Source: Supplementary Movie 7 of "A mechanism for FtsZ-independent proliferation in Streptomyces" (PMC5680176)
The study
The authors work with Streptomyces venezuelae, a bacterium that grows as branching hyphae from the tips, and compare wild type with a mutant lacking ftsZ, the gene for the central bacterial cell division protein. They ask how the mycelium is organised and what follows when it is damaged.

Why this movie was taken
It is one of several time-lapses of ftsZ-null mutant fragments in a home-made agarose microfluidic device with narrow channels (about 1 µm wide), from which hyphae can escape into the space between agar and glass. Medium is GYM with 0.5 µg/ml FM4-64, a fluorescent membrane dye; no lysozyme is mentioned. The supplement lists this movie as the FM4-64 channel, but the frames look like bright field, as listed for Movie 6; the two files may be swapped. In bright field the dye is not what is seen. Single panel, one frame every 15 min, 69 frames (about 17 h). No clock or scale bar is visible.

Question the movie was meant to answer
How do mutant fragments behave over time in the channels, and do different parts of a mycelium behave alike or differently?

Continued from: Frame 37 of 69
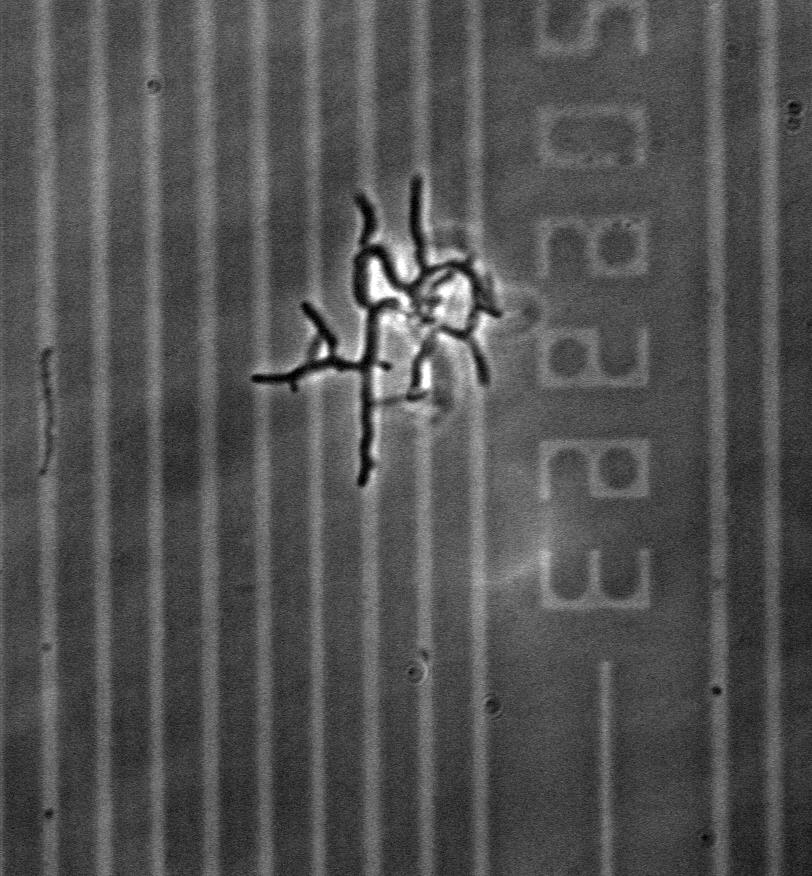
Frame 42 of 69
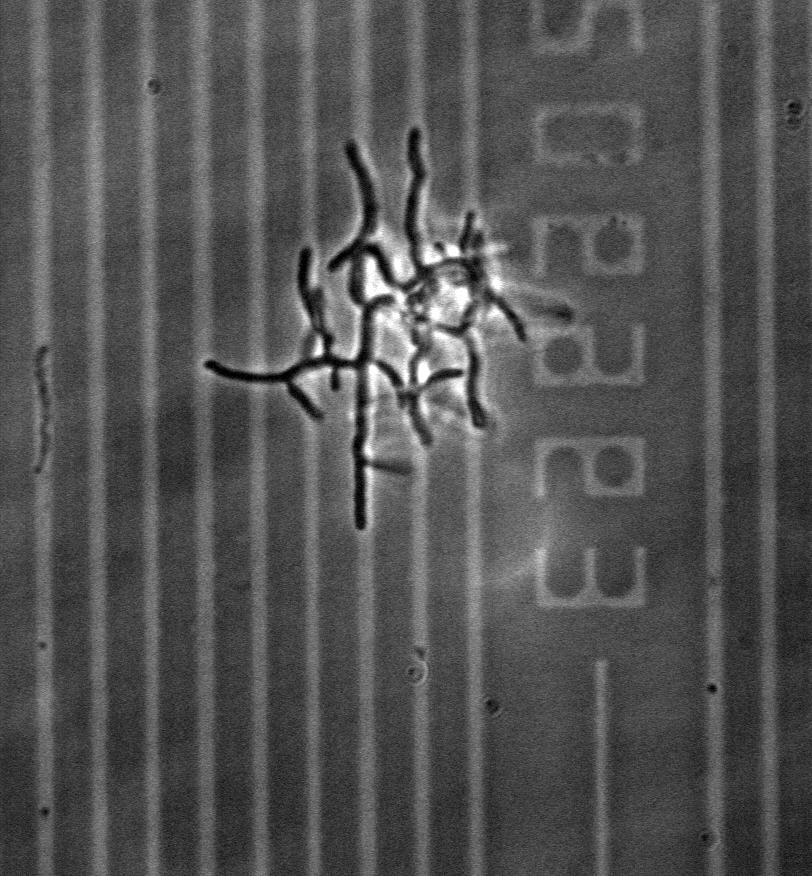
The living fragment is now building a network from both young and old wall, and its growth is still rising. The clear leading tips each gained about four hyphal widths in 75 minutes, roughly 2 µm per hour or slightly more, while side branches kept appearing behind them. Both foci suspected of being left behind have proved to be branches: the stub behind the side branch's outer tip became a full arm, and the bump behind the straight-ahead tip a fainter one, probably leaving the focal plane.

Older wall is active too. A second arm emerged at the original bend after about 45 minutes and lengthened quickly, and a short stub rose from the side branch near its base. Reactivated DivIVA foci or new ones could explain both. The branch descending from the hook's lower prong now ends in two diverging arms, and further arms radiate from the hook, where overlap hides their origins.

No arm visibly stops or empties, consistent with pressure being maintained throughout. The thin fragment remains unchanged.

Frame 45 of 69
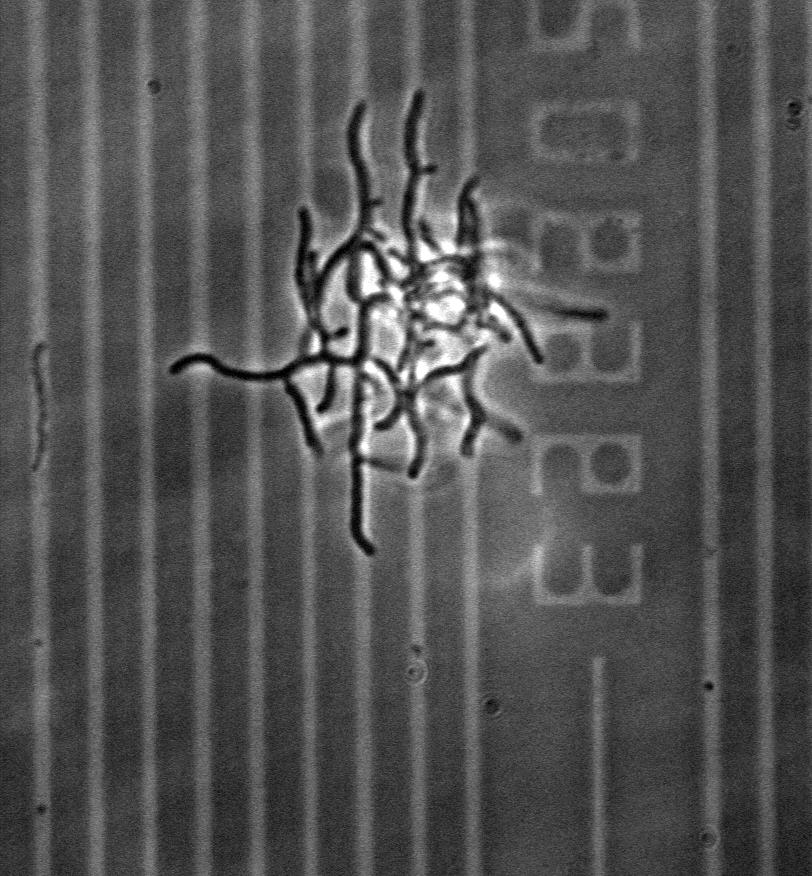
The living fragment is still adding growth sites, and most of its outer tips have sped up again: the two upward leaders clearly, the sideward one slightly, while the downward leader held its pace. Each gained about two and a half to three hyphal widths in 45 minutes, roughly 2-2.7 µm per hour. Meanwhile the wall they left behind is starting branches. During the last half hour a side stub appeared on the outer side of a kink in one upward hypha, and short stubs formed near the base of its neighbour. In Streptomyces, branches tend to emerge on the outer side of curved hyphae, and the DivIVA of Bacillus subtilis prefers strongly curved membrane [PMC3297577], so the kink may have held a focus there.

Near the hook, the downward arm forked close to its tip, and new arms emerged at the junction of the crossing hyphae and near the base of the side branch. The stretch joining that forked arm to the hook lost contrast where another hypha reached it, probably by displacement or defocus, because both prongs kept advancing afterwards, though modestly.

The thin fragment still shows no growth or regained contrast.

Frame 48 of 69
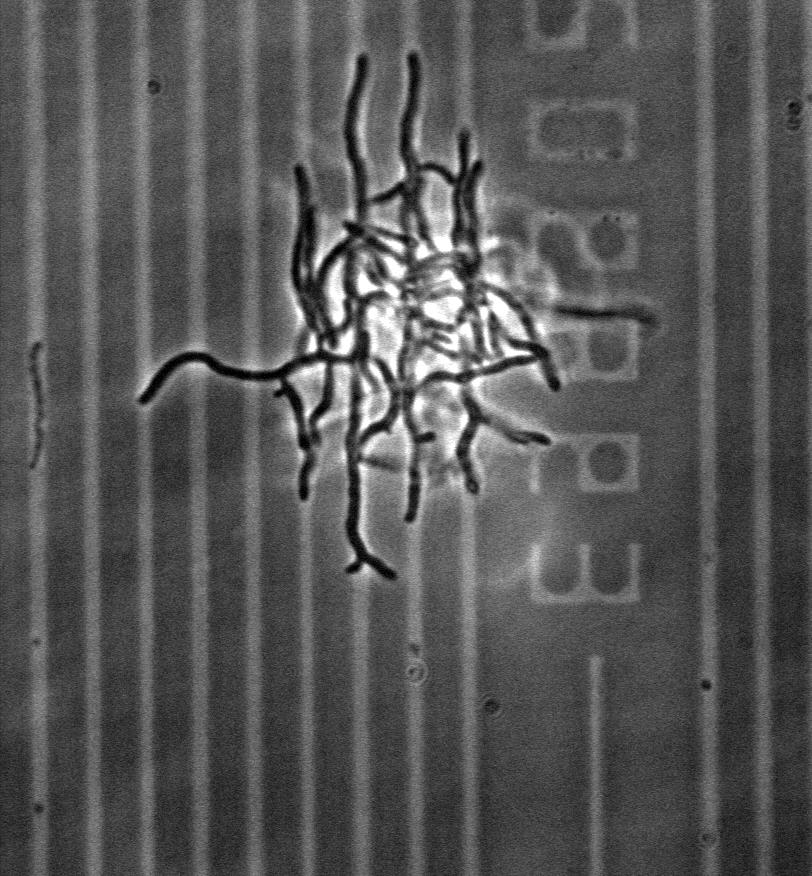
The living fragment is now filling in its interior while most of its outer tips still speed up. The leaders gained about three to four hyphal widths in 45 minutes, roughly 2.7-3.6 µm per hour, though one upward leader only held its earlier pace. The tips therefore do not accelerate in step, which suggests that each tip's own machinery sets part of its speed even if cytoplasm and pressure are shared.

The downward leader forked: after its tip bent, a stub rose on the outer side of the bend within about 30 minutes, while the tip moved on. This again fits a DivIVA focus left on curved membrane. The side stubs on the two upward hyphae lengthened until each reached a neighbouring hypha, without evidence of fusion. New stubs appeared on the central downward arm and near the base of the lower side branch, so older wall remains a source of tips.

Both prongs of the forked arm near the hook advanced about three widths, and the outer one appears to be splitting again, which further argues against lost pressure there. The thin fragment remains inert.

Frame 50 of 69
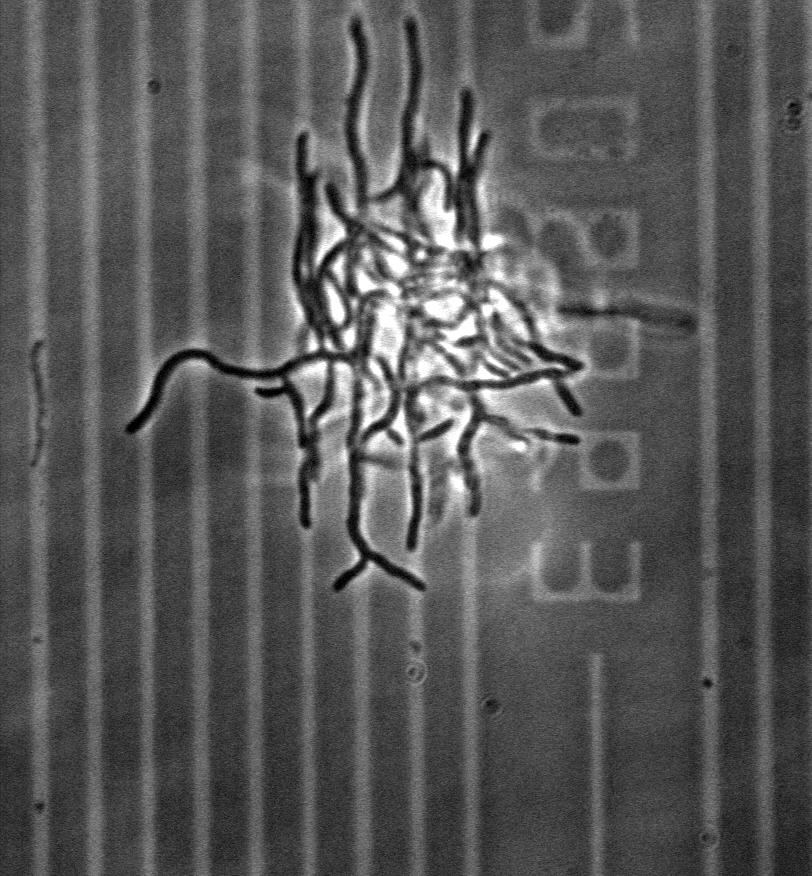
The living fragment's leading tips are still accelerating: most gained about three hyphal widths in only 30 minutes, perhaps 3.5-4 µm per hour. Similar gains on opposite sides suggest that wall synthesis and turgor are well supported across the mycelium.

Stubs keep maturing into hyphae. The downward leader's fork is now a full Y with both prongs advancing, and the side stub near the sideward leader lengthened steadily. A new stub rose beside the bend of a curved inner arm, again compatible with DivIVA gathering on curved wall.

The arched branch between the upward hyphae did not end where it met its neighbour but turned and grew down alongside it, so contact probably deflected the tip rather than causing fusion. On the forked arm near the hook, the base and one prong lost contrast, but the outer tip kept extending, so defocus is likelier than emptying. The thin fragment remains inert.

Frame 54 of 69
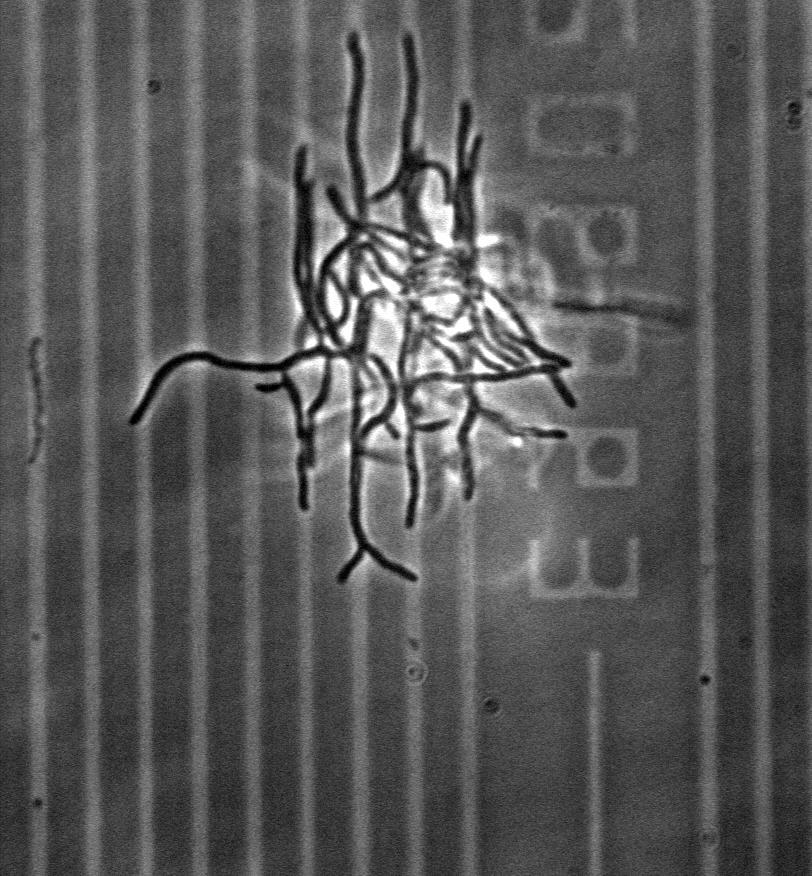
The living mycelium has abruptly stopped growing and shrunk as a whole, most likely because it lost turgor. Within the first 15 minutes tips on every side pulled back, the longest upward ones by more than a hyphal width, while the channels kept their spacing. Overall span fell by roughly 4%, the Y's prongs by about a tenth, and nothing re-extended in the next 45 minutes. Growth cannot remove wall this way; wall stretched by internal pressure would recoil when that pressure fell.

A membrane-dye (FM4-64) recording of this same mycelium brightens sharply in the same 15 minutes, most in the old core and in short, abruptly ending blocks of the outer arms. Dye has probably reached inner membranes, so the envelope was breached. By the end of the hour stained threads lie in channels beyond several tips, an escape that bright field barely shows. The Y's prongs and the sideward leader kept smooth membrane outlines beyond such blocks, yet recoiled too. Pressure was thus probably shared throughout, while partial internal barriers may have slowed membrane damage.

A second mycelium, apparently in the same run, collapsed about 1.5 hours earlier, so one device-wide osmotic shift is unlikely; light and dye stress remain possible. Most hyphae stay strongly contrasted, so death is likely but not yet shown.

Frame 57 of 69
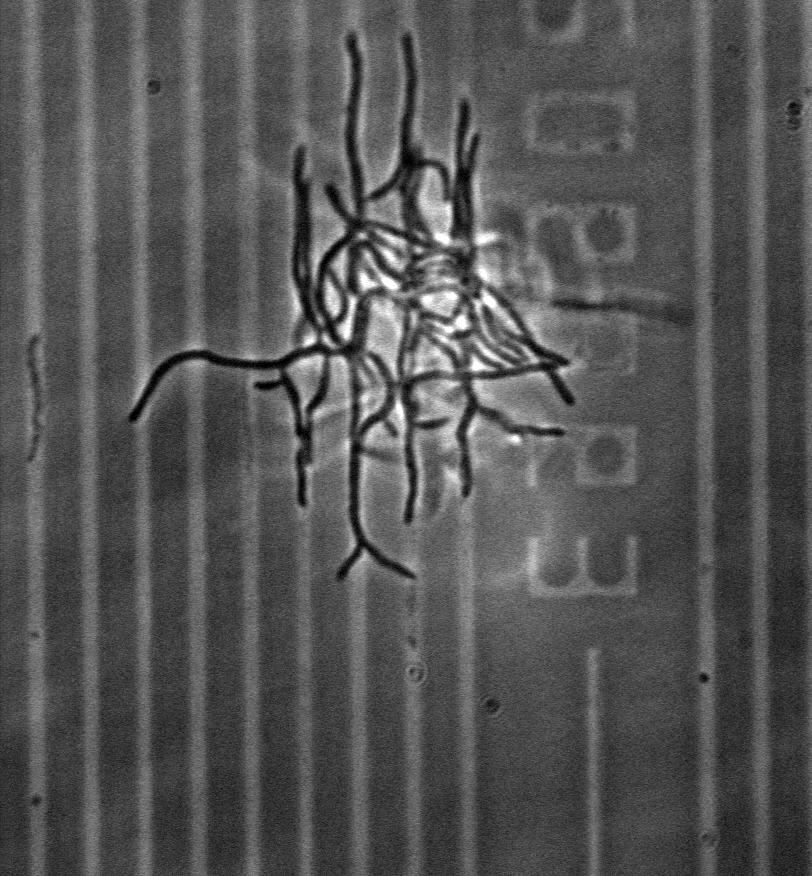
The mycelium stays arrested and has begun to fade. In these 45 minutes no tip extended, no new branch appeared and the hyphae did not shorten measurably further. The shrinkage was therefore a single rapid step, as expected of elastic wall relaxing to its unstretched length.

Most arms lost roughly a tenth of their contrast while the thin fragment and the channels kept theirs, so defocus is an unlikely cause and contents are probably starting to leave. Faint beads now lie in the channel beyond one prong of the Y. The membrane-dye recording shows more: stained threads fill several channels past the tips, and membranes near the side branch's base have broken into beads. The sideward leader and the Y's prongs, by contrast, still have smooth outlines. Membrane breakdown is thus uneven, although the loss of pressure was general.

No arm has sealed itself off and restarted about an hour and a half after the collapse. Hyperosmotic stress halts S. coelicolor for two to three hours before new side branches form [PMC10117811], but escaping material fits a breached envelope better than osmotic adaptation. Death is now likely, though bright field alone could not settle it.

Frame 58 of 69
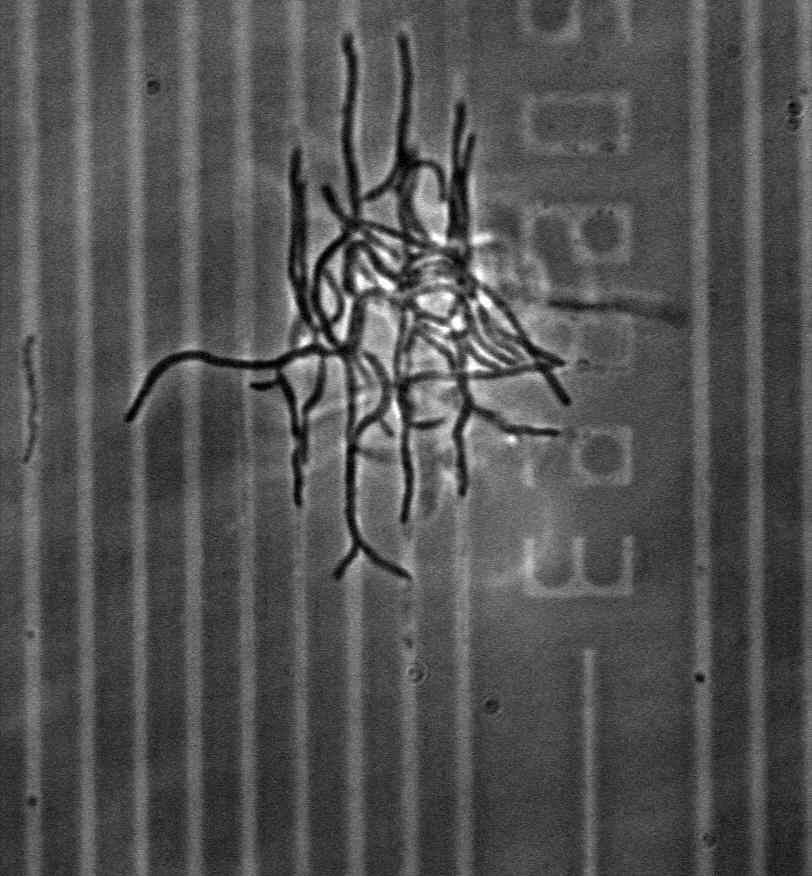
The mycelium did not regrow in these 15 minutes, and it keeps fading slightly. Once the field's small sideways drift is allowed for, every outer tip keeps its place relative to the channels, no stub has appeared on young or old wall, and the hyphae neither shortened further nor regained length. Before the collapse, the leading tips would have covered more than one hyphal width in this time, so even a partial restart should have begun to show.

The lack of re-lengthening matters too: a mycelium adapting to an osmotic shock by restoring its turgor would be expected to stretch its wall again, probably before its tips resumed growth. Several arms lost a little more contrast while the thin fragment and the channels did not, so contents are probably still leaking. The membrane-dye recording supports this, with fresh bright material beyond the tip of an upward hypha, while the sideward leader still keeps a smooth membrane outline. A lasting loss of pressure with continuing leakage is therefore the best reading.

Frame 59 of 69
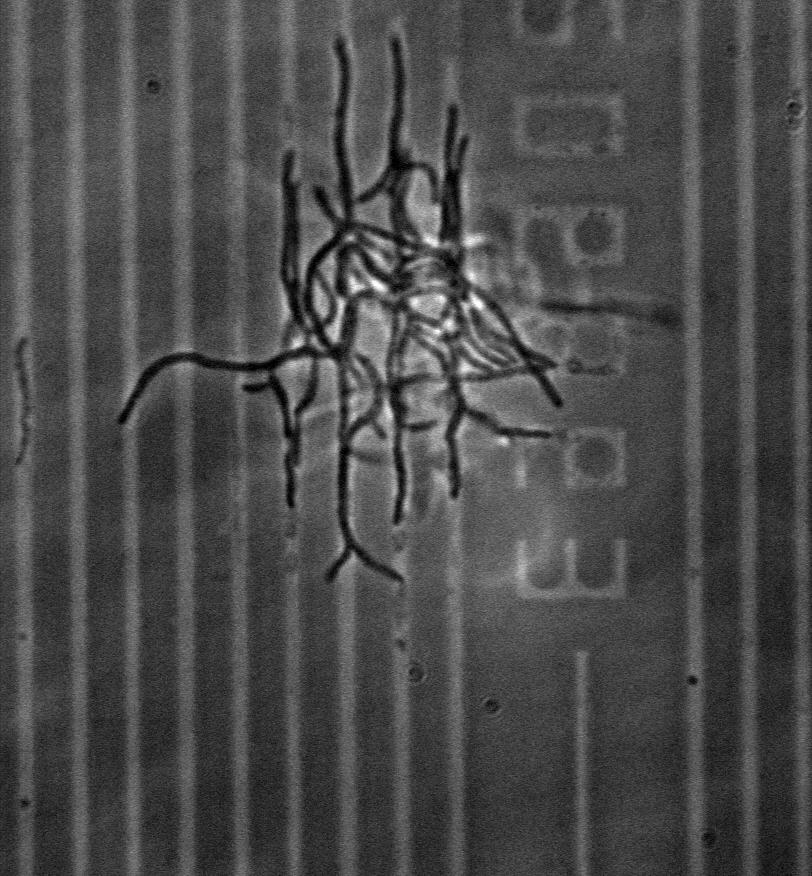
The mycelium remains arrested, about two hours after the collapse, and it is leaking. Once the field's renewed sideways drift is allowed for, the upward, sideward and downward tips keep their positions relative to the channels. No stub has appeared in the clearly focused arms, and the hyphae have neither re-stretched nor measurably shortened. Neither tip growth nor turgor has recovered in any part, including the young outer arms, so there is no sign that one arm sealed itself off and survived alone.

Small round specks stand out more in the channels just beyond two downward arms. They are probably escaped membrane and cytoplasm: the membrane-dye recording of the same mycelium shows bright beads at these places, in line with the arms behind them. The field also dimmed and shifted here, so the further loss of hyphal contrast cannot all be read as emptying. The sideward leader and the Y's prongs still keep smooth membrane outlines, which suggests that membrane failure reaches these outer arms late. The thin fragment is unchanged.

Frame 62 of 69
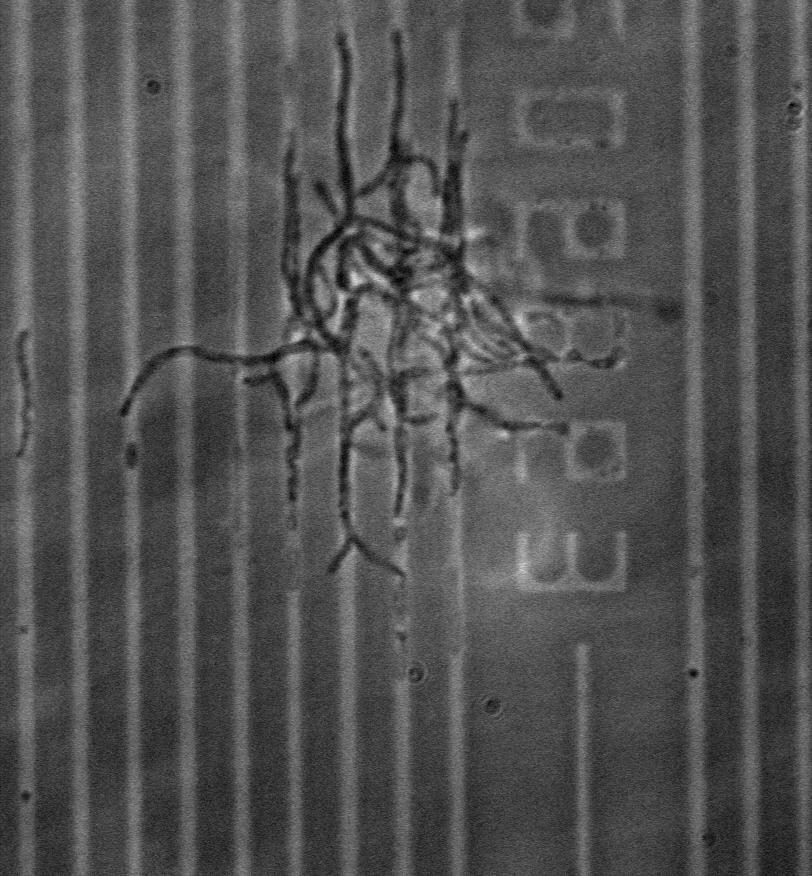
The arrested mycelium is now emptying fast, so death has become by far the likeliest outcome. Over these 45 minutes the hyphae faded progressively in all directions, most losing a third to a half of their remaining contrast, and many turned thin, uneven and granular, most clearly the downward arms. The thin fragment and nearby debris did not fade, so defocus alone is a poor explanation.

At the sideward leader's end a small dark body appeared within the first 15 minutes and then lay separate in the same channel, while the tip itself stayed put. The membrane-dye recording shows what happened: this arm, smooth-walled until now, collapsed from its base outward as a bright plug left its tip, and was beaded 15 minutes later. One of the last intact arms therefore burst at its end, where the youngest, least mature wall is probably weakest; autolytic enzymes may have helped. Beaded material beyond one inner tip also became more prominent, and the neighbouring side arm's end developed a small knob.

The upward hyphae and the old core keep the most contrast, whereas the sideward and Y-shaped arms have paled, so drainage is uneven. No part has resumed growth.

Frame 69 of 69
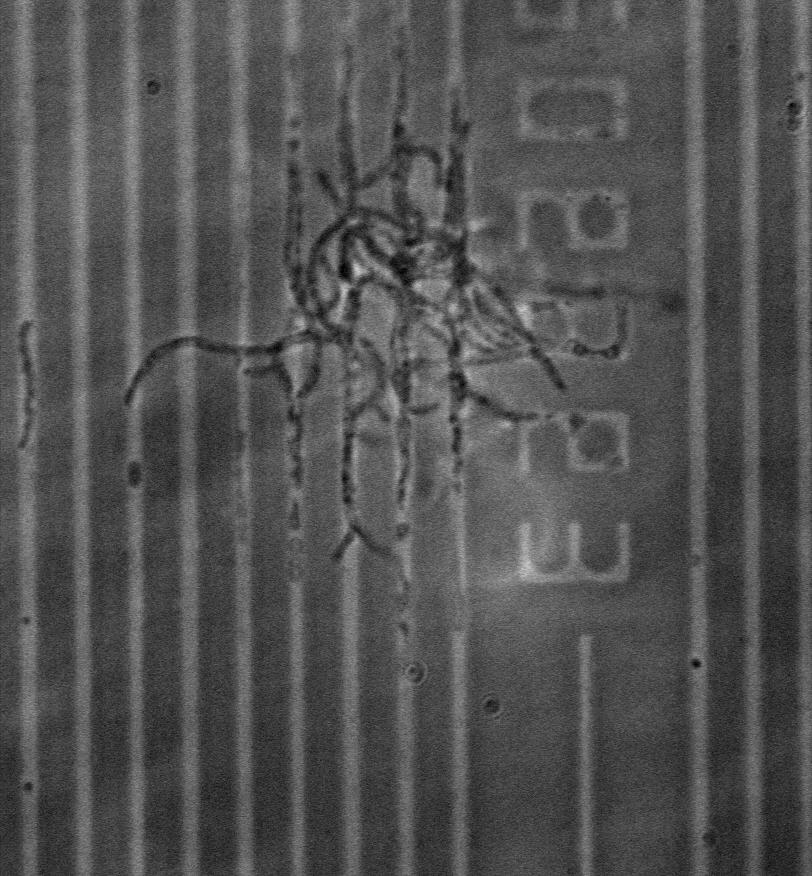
The mycelium has gone on draining and now looks dead throughout. The two central upward hyphae, still dark at first, paled steadily over the first hour or so and are now granular ghosts. Their left neighbour broke into beads, and similar beads now lie beyond its former tip. The Y-shaped arm's stem became granular too.

Material continues to escape at the ends: the side arm's knob separated into a free body within 30 minutes, and the body ahead of the sideward leader moved farther along its channel, probably pushed by outflow or carried by medium.

Only the old core keeps much contrast, and nothing regrew in the roughly 4.5 hours after collapse. In the membrane-dye recording almost every arm ends as beads or shreds; the Y's prongs hold a continuous outline longest, but they too stay still. The whole mycelium therefore stopped together, while its arms emptied at different times, probably as membranes and walls opened locally. That fits shared pressure with internal barriers too weak, or formed too late, to save a part; the trigger remains unseen. The thin fragment ends as it began, inert.

